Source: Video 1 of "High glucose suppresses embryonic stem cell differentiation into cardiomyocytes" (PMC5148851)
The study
The authors differentiate mouse embryonic stem cells into cardiomyocytes in medium with low (5 mM) or high (25 mM) glucose and compare the cultures. The cells are E14 cells first adapted stepwise to 5 mM glucose (called GR-E14). Embryoid bodies are made in hanging drops for 3 days, kept in suspension for 2 days, then plated on gelatin-coated dishes to differentiate further.

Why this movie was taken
It is the low-glucose example of a pair used to compare contraction of the differentiated cultures; Video 2 is the high-glucose one. A single panel appears to show a plated, differentiating culture in transmitted light, with no stain or fluorescent marker described. The text cites it with day 10 contraction counts, but the day of this recording is not stated; GR-E14 is the likely line, though not named in the caption. Frame interval, playback speed and scale are not given, and no clock or scale bar is printed.

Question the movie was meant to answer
Does any part of the culture contract, where, and how often and how regularly?

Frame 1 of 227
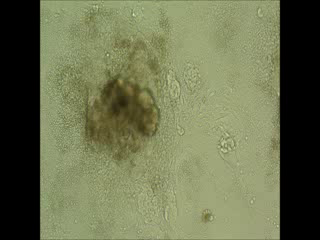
An embryoid body has attached to the gelatin and its cells have spread outward, leaving a thick core of piled-up cells and debris, so dense that it blocks most of the transmitted light. Around it lies a granular, multilayered outgrowth that thins on one flank into flattened, elongated cells, with a few rounded clusters on top. In other mouse ES cultures, such bodies form a mixture of germ-layer derivatives, and mesoderm gives rise to patches of cardiomyocytes, often in or beside the core. With no marker here, cell types cannot be assigned by shape; the elongated cells could be fibroblast-like, endodermal or something else.

If cardiomyocytes are present, pacemaker-like cells would depolarize spontaneously, gap junctions would pass the action potential on, and calcium entry and release would drive sarcomeres to shorten, tugging passive neighbours along. Glucose could bear on this through metabolism and signalling that influence differentiation and maturation, and this low-glucose culture tests whether a beating tissue has formed and how regular its rhythm is.

At this instant the culture is well attached and structurally heterogeneous, but a single frame cannot show whether it is contracting or at rest. Repeated, recoiling displacement of the core or outgrowth would be the evidence, distinguishable from drift, which moves everything together.

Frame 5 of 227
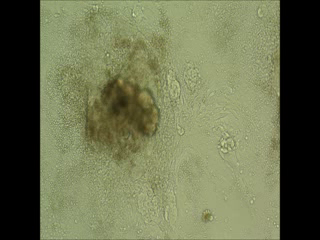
The embryoid body and its outgrowth stay mechanically quiet over these few frames. The core keeps its outline, and the rounded clusters and elongated cells beside it hold their positions, with no inward pull and recoil. The slightly crisper texture in the core and granular outgrowth is video compression settling after the first frame, not cells moving.

This stillness does not rule out cardiomyocytes. Beating cells spend part of each cycle relaxed, with cytosolic calcium low after reuptake into the sarcoplasmic reticulum and extrusion by sodium–calcium exchange, while pacemaker-like cells drift slowly toward threshold. The culture could be in such a pause, could hold contractile cells too few or too deeply buried to move the visible surface, or could contain none. With the frame interval unknown, five frames may cover only a small part of one cycle. They do provide a resting reference against which a later twitch can be judged.

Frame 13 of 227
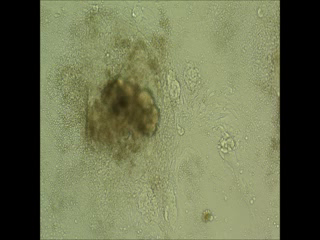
A patch of the outgrowth contracts at about frame 10, the first beat of the recording. The cells lie in an oval group well beyond the core's ragged, trailing fringe. They are drawn abruptly together by about one per cent of the core's width and have begun to ease back by frame 13. The core, the elongated cells beside its pale lobe and the rounded cluster on the thin flank do not move with them, so this is local shortening and not drift of the dish. The field-wide refresh of grain at frame 13 is compression and is separate from the beat.

The abrupt onset and start of recoil fit a cardiac twitch: an action potential opens L-type calcium channels, calcium release follows, and the sarcomeres shorten. Without a marker another muscle type cannot be excluded, but cardiomyocytes are the likeliest source in a culture made to yield them. The opaque core is not the beating part here. Contractile cells have formed in low glucose, in thin outgrowth some distance from the core; one beat gives no rhythm yet.

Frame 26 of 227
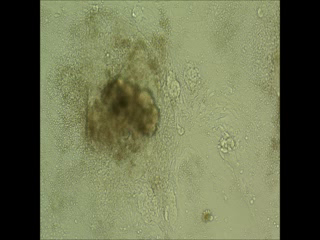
Contraction appears at three more places in the culture, one after another. While the oval outgrowth patch is relaxing, the rounded cluster with the long process twitches at about frame 15, and elongated cells beside the oval patch move at the same time. All have eased back by about frame 25. The elongated cell cluster beside the core's pale lobe then contracts abruptly at frame 26. Its two ends draw toward each other by up to one to two per cent of the core's width, and the stalked cell is tugged slightly along its stalk.

The core itself shows no strain, so at least three contractile groups lie in the outgrowth around it. The order, with the oval patch first, the rounded cluster about five frames later and the cluster by the pale lobe about sixteen frames after the patch, could be an action potential spreading slowly through intervening cells that do not shorten. In other cultures, fibroblasts joined by gap junctions have carried activation between strands of cardiomyocytes over up to 300 µm (PMC10538996). Separate pacemakers that happen to fire in this order would look the same after one cycle. The long process on the rounded cluster therefore belongs to, or lies beside, contractile cells.

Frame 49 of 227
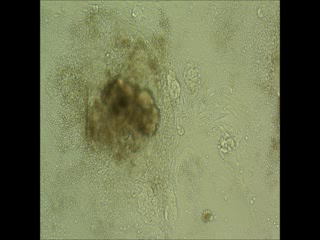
The elongated cluster beside the pale lobe relaxes, and then the whole culture rests. It holds its shortened state to about frame 30, lets go in steps between frames 31 and 37, and returns to its starting shape, taking the stalked cell back with it. Recoil to the earlier state confirms that frame 26 was a twitch. Calcium is presumably being pumped back into the sarcoplasmic reticulum and extruded by sodium–calcium exchange, letting the sarcomeres lengthen.

The twitch stays near its peak for five frames and has mostly relaxed within ten, a few tenths of a second if playback is 25–30 frames per second, which is a guess. From about frame 37 to 49 no patch contracts, which is a shared diastole. During such a pause, pacemaker-like cells would be drifting toward threshold, but voltage is not recorded here. The core stays still throughout; its softer mottling is compression.

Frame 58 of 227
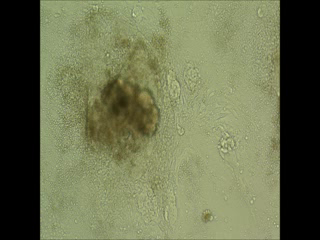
The culture begins its second cycle of beats. The oval outgrowth patch contracts at frame 50, about 40 frames after its first beat. The rounded cluster with the long process follows at frame 53, and the elongated cells beside the oval patch at about frame 56. The oval patch and the rounded cluster are already letting go by frames 56–58.

The same order and a similar short delay make coincidence less likely. The oval patch probably holds, or lies nearest to, the leading pacemaker, and the other groups are driven through cells between them that do not visibly shorten. A mechanical tug is a weaker explanation, because tissue between the oval patch and the rounded cluster does not move.

The elongated cluster beside the pale lobe stays relaxed, and the stalked cell attached near it keeps its position. At 25–30 frames per second, still a guess, 40 frames is about 1.3 to 1.6 seconds. The core remains still.

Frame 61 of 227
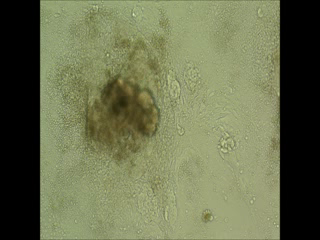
The contracted groups finish relaxing. The rounded cluster with the long process, the oval outgrowth patch and the elongated cells beside it ease back to nearly their resting shape by frame 61. Their return after a second, similar twitch shows elastic recoil of muscle and its surroundings, with the sarcomeres presumably releasing as cytosolic calcium falls.

The elongated cluster beside the pale lobe, which contracted after the first beat of the oval patch, is still at rest eleven frames after the second. The core does not move. The scattered change in grain at frame 61 is a compression refresh and comes on top of the relaxation without hiding it.

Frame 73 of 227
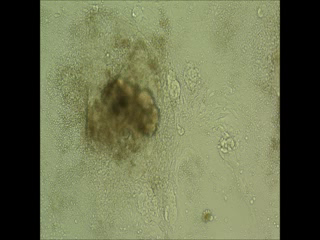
The culture rests between beats. Apart from a last trace of recoil, neither the oval outgrowth patch, the rounded cluster nor the elongated cluster beside the pale lobe shortens, and the core stays still. The change in grain at frame 73 is everywhere at once and without displacement, so it is a compression refresh and not a beat.

The elongated cluster beside the pale lobe has now clearly missed the second cycle: it contracted about sixteen frames after the oval patch's first beat, but has not moved in the twenty-odd frames since the second. If it is driven by the same impulse, conduction to it failed or it was still refractory. If it has its own pacemaker, that pacemaker is slower. In other work, coupling to fibroblasts lowers the beating rate of ES-derived cardiomyocytes (PMC4736407), so non-muscle neighbours could contribute to a dropped beat, but nothing here tests that.

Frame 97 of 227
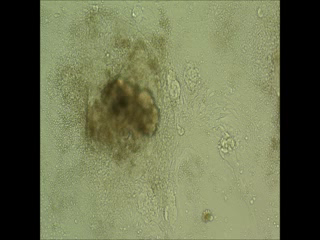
The culture's rest ends with a third cycle, in the same order as before. The oval outgrowth patch contracts at frame 91, the rounded cluster with the long process at frame 93 and the elongated cells beside the oval patch at about frame 96. By frame 97 the oval patch and the rounded cluster are already relaxing. The core and its lobed margin do not strain.

The oval patch has now fired at frames 10, 50 and 91, about 40 frames apart, which is a regular rhythm. The rounded cluster has followed it each time, by two to five frames. Such locking fits electrical coupling through intervening cells to one leading pacemaker; two independent pacemakers would be expected to drift apart over more cycles. At 25–30 frames per second, a guess, the rate would be about 37 to 45 beats per minute. The elongated cluster beside the pale lobe is still relaxed.

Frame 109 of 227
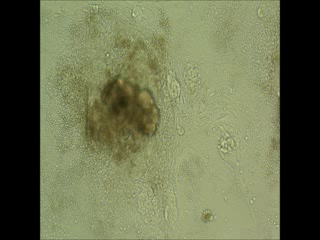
The elongated cluster beside the core's pale lobe contracts again. It starts to shorten at about frame 99, reaches its peak at frame 102 and holds it until about frame 106, with its ends drawn together and the stalked cell tugged along its stalk. It is letting go by frame 109. Meanwhile the oval outgrowth patch, its neighbouring elongated cells and the rounded cluster relax, so the culture does not beat as one sheet.

This is the cluster's second beat, about 76 frames after its first and nearly twice the oval patch's cycle of about 40 frames. Both beats came some eight to sixteen frames after the oval patch fired. That pattern fits an impulse that reached this cluster on the first and third cycles and failed on the second, a two-to-one response. A slower pacemaker of its own is also possible. The core's slight shading change goes with no displacement of its margin, so the muscle lies in the outgrowth beside it.

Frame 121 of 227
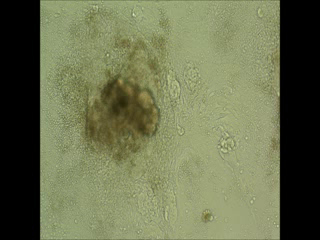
The elongated cluster beside the pale lobe completes its relaxation, with most of the recoil at about frame 110 and a slow remainder over the next ten frames. All the beating groups are then at rest. A fast release with a slow tail is what would be expected as calcium is removed and the stretched, non-muscle surroundings settle back, though neither is measured here. The softened grain at frame 121 is compression.

The spread cells, the stalked cell and the long process return to the same places after each twitch and have not visibly crawled or retracted. In other cultures such remodelling takes minutes to hours, so the recording probably covers seconds. Twitches that last five to ten frames, a few tenths of a second at 25–30 frames per second, fit near-real-time playback, though the frame rate is still a guess.

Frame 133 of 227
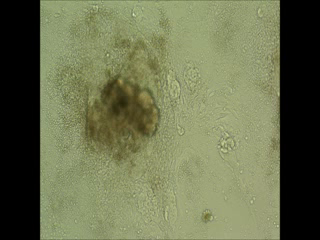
The culture is in the pause between cycles. For most of this interval no group contracts: the oval outgrowth patch, the rounded cluster and the elongated cluster beside the pale lobe all hold their resting shapes. At about frame 131 a small part of the oval patch begins to shift, by roughly a quarter of a full beat. It comes about 40 frames after that patch's last contraction, when the next one is due, so it is probably the start of a twitch in the cells that lead this patch.

The outgrowth beyond the core's apex, its strands and its small bright body keep their spacing, so no contraction is seen there, and the core stays still. The widespread change in grain at frame 133 is compression.

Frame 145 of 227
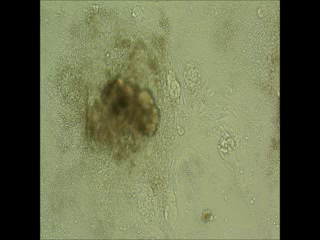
The oval outgrowth patch completes the contraction it had just begun, reaching full shortening at frame 134, and opens the fourth cycle. The rounded cluster with the long process contracts in two steps at frames 137 and 139, and the elongated cells beside the oval patch follow at about frame 139. All are relaxing by frames 142–145. The core's apex, lobed margin and curved edge show no strain.

The oval patch's beats at frames 10, 50, 91 and 134 are 40 to 43 frames apart, and the rounded cluster has followed each one by two to five frames. Four cycles in the same order strengthen the case that one pacemaker leads and that its impulse crosses tissue that does not itself shorten. The delay is only one or two fresh images, because the picture content changes about every two to three frames, so conduction speed cannot be measured well. Calcium or voltage imaging would show whether the quiet cells between the groups carry the signal.

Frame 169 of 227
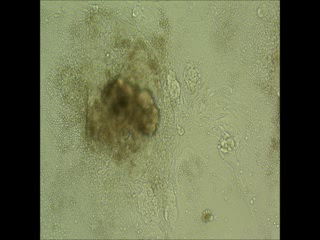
The elongated cluster beside the pale lobe contracts a third time, at about frame 147, and relaxes between frames 153 and 157. While it is relaxing, a small cell body with a bright spot in the outgrowth beyond the core's apex contracts at frames 153–156, holds until about frame 163 and has mostly recoiled by frame 169. This is a fourth separate contractile site, and its first beat in the recording.

The elongated cluster fired 45 frames after its last beat, close to one cycle of the oval patch, where its previous interval was nearly two cycles. It again followed the oval patch, this time by about thirteen frames. An impulse that reaches it on some cycles and fails on others would give intervals near one or two multiples of the leading rhythm, although three beats cannot exclude a pacemaker of its own.

The site beyond the apex fired six to nine frames after the elongated cluster, so it may have been next in line. It did not follow that cluster's first two beats, so any link is unreliable. The core again shows no strain.

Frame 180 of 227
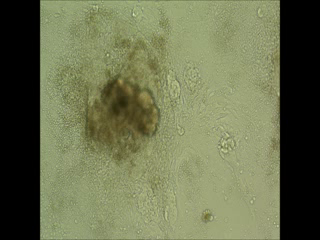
The oval outgrowth patch opens a fifth cycle, with a small shift at frame 172 and full contraction at frame 174. The rounded cluster with the long process follows at frame 177. By frame 180 both are relaxing. The interval from the oval patch's last beat is again about 40 frames, so its rhythm stays regular.

The elongated cells beside the oval patch, which moved in each of the first four cycles, barely move this time. They are therefore not simply dragged by the oval patch, because its shortening was as strong as before; they probably contract on their own when an impulse reaches them, and this one largely failed to do so. The rounded cluster, farther away, was still captured, so the block is local and not a failure of the pacemaker. The elongated cluster beside the pale lobe, the stalked cell, the site beyond the apex and the core keep still.

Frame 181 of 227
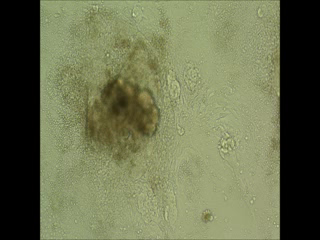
The oval outgrowth patch and the rounded cluster are part-way through relaxing in this single-frame step, after the contractions at frames 174 and 177. No new contraction starts.

The grain shifts at once in the core, the granular outgrowth and distant parts of the culture without displacement. Such field-wide steps recur every twelve frames and are compression refreshes. The beats differ from them: each is confined to one group of cells, moves its structures and returns them, and recurs about every 40 frames in the oval patch and the rounded cluster. The refreshes must not be counted as a heartbeat, and the beats must not be dismissed as refreshes.

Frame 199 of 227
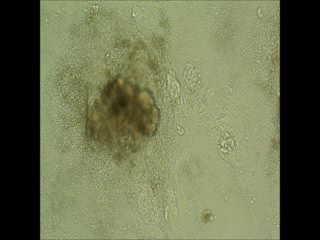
The rounded cluster with the long process finishes relaxing, with its main release at about frame 182, and the oval outgrowth patch is back at rest. From about frame 193 the whole culture is in diastole. The lower core, its curved edge and its ragged fringe show no strain.

The elongated cluster beside the pale lobe has missed this cycle too. Its earlier beats came within sixteen frames of the oval patch, and by frame 199 that time is well past. It has therefore followed the oval patch on the first, third and fourth cycles and failed on the second and fifth. Intermittent conduction along a weakly coupled path, slow recovery from refractoriness in these cells, or a slower pacemaker of their own could each explain this. Metabolism, temperature and non-muscle neighbours could influence any of these, and the movie does not separate them.

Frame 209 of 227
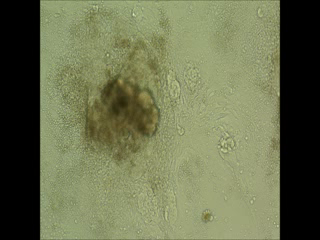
The culture rests between its fifth cycle and the next, and none of the contractile groups shortens. The oval outgrowth patch last fired at frame 174, so at its usual interval of about 40 frames no beat is due in this interval; the stillness is the diastole of a regular rhythm.

The mottling and grain that change at frame 205 do so everywhere at once, at the twelve-frame compression refresh, with no tissue drawn in and released. At 25–30 frames per second, a guess, that refresh would mimic a rate of about two per second, roughly three times faster than the true local rhythm of the oval patch. The core remains still, as it has through every beat around it.

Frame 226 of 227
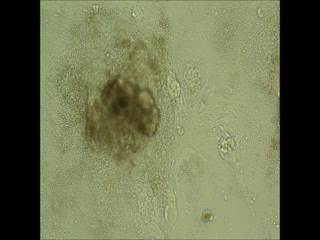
The culture runs through a sixth cycle and ends with one group still contracted. The oval outgrowth patch contracts at about frame 215. The elongated cells beside it, which nearly failed in the last cycle, recover and follow at about frame 218, and the rounded cluster with the long process contracts at frame 220. Those groups are relaxing when the elongated cluster beside the pale lobe contracts at frame 226, drawing its ends together and tugging the stalked cell.

The oval patch has now beaten six times at intervals of 40 to 43 frames, and the rounded cluster six times, always two to five frames later. The elongated cluster beat four times, at frames 26, 102, 147 and 226, so its intervals of about 76, 45 and 79 frames are irregular but close to one or two cycles of the oval patch. The small site beyond the apex beat once. One regular leading pacemaker with incomplete conduction to weakly coupled groups is the simplest reading; separate pacemakers remain possible for the sites with few beats. The core never visibly contracted.

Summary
This plated embryoid body beats, but only in small groups of cells in its outgrowth; the thick core stays still. The lead group is an oval patch beyond the core's trailing fringe. It contracts at frames 10, 50, 91, 134, 174 and 215, a regular rhythm with intervals of 40 to 43 frames. The rounded cluster with a long process follows every beat by two to five frames. Elongated cells beside the oval patch follow five of six beats and nearly fail on the fifth. An elongated cluster beside the core's pale lobe contracts at frames 26, 102, 147 and 226, an irregular pattern that follows the oval patch on four cycles and skips two. A small site beyond the apex contracts once, at about frame 153. Each twitch draws cells together by about one to two per cent of the core's width or less, and every group seen through its relaxation recoils. These are probably cardiomyocytes, in which calcium entry and release would shorten the sarcomeres. The fixed order suggests one pacemaker whose impulse crosses cells that do not shorten, with conduction failing on some cycles. Field-wide texture steps every twelve frames are compression and not beats.

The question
The movie answers it for this field. Contraction occurs in at least four separate places around the core, and none is seen in the core itself. The oval patch and the rounded cluster beat six times each, regularly. At 25–30 frames per second, a guess, that is about 37 to 44 beats per minute. The cluster beside the pale lobe beats four times, at intervals near one or two cycles of the leader, and the site beyond the apex beats once. So cardiomyocyte-like function does form in low glucose, with a regular leader and irregular followers. Absolute rates need the true frame rate. Muscle buried in the opaque core could still be active unseen. In the paired high-glucose movie, one patch contracts twice, at about frames 91 and 280 of 335, so it is much slower per frame, about 189 frames against 41. That comparison assumes equal playback and rests on one field each; it cannot by itself establish an effect of glucose.

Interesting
1. The oval patch and the rounded cluster stay locked for six cycles, although the tissue between them does not move. Flattened cells may carry the impulse electrically; in other cultures, fibroblasts coupled by gap junctions have relayed activation over up to 300 µm (PMC10538996). Confidence in the locking is high and in the route low. Voltage imaging, a gap-junction blocker or cutting the tissue between the groups would test it.

2. The elongated cluster beside the pale lobe skips the second and fifth cycles, and the cells beside the oval patch nearly fail on the fifth. Intermittent conduction block fits, but a slower, independent pacemaker in the elongated cluster also could. Confidence is moderate, because it beats only four times. A longer recording with calcium imaging, or pacing the oval patch, would separate these.

3. Beating lies in the outgrowth, while the very dark core stays still. Cardiomyocytes may have formed or survived better at the thin edge, or muscle in the core may be too constrained or hidden to move its surface. Confidence in the visible pattern is high and in its cause low. Cardiac troponin staining, a viability dye and optical sections in both glucose conditions would distinguish these.

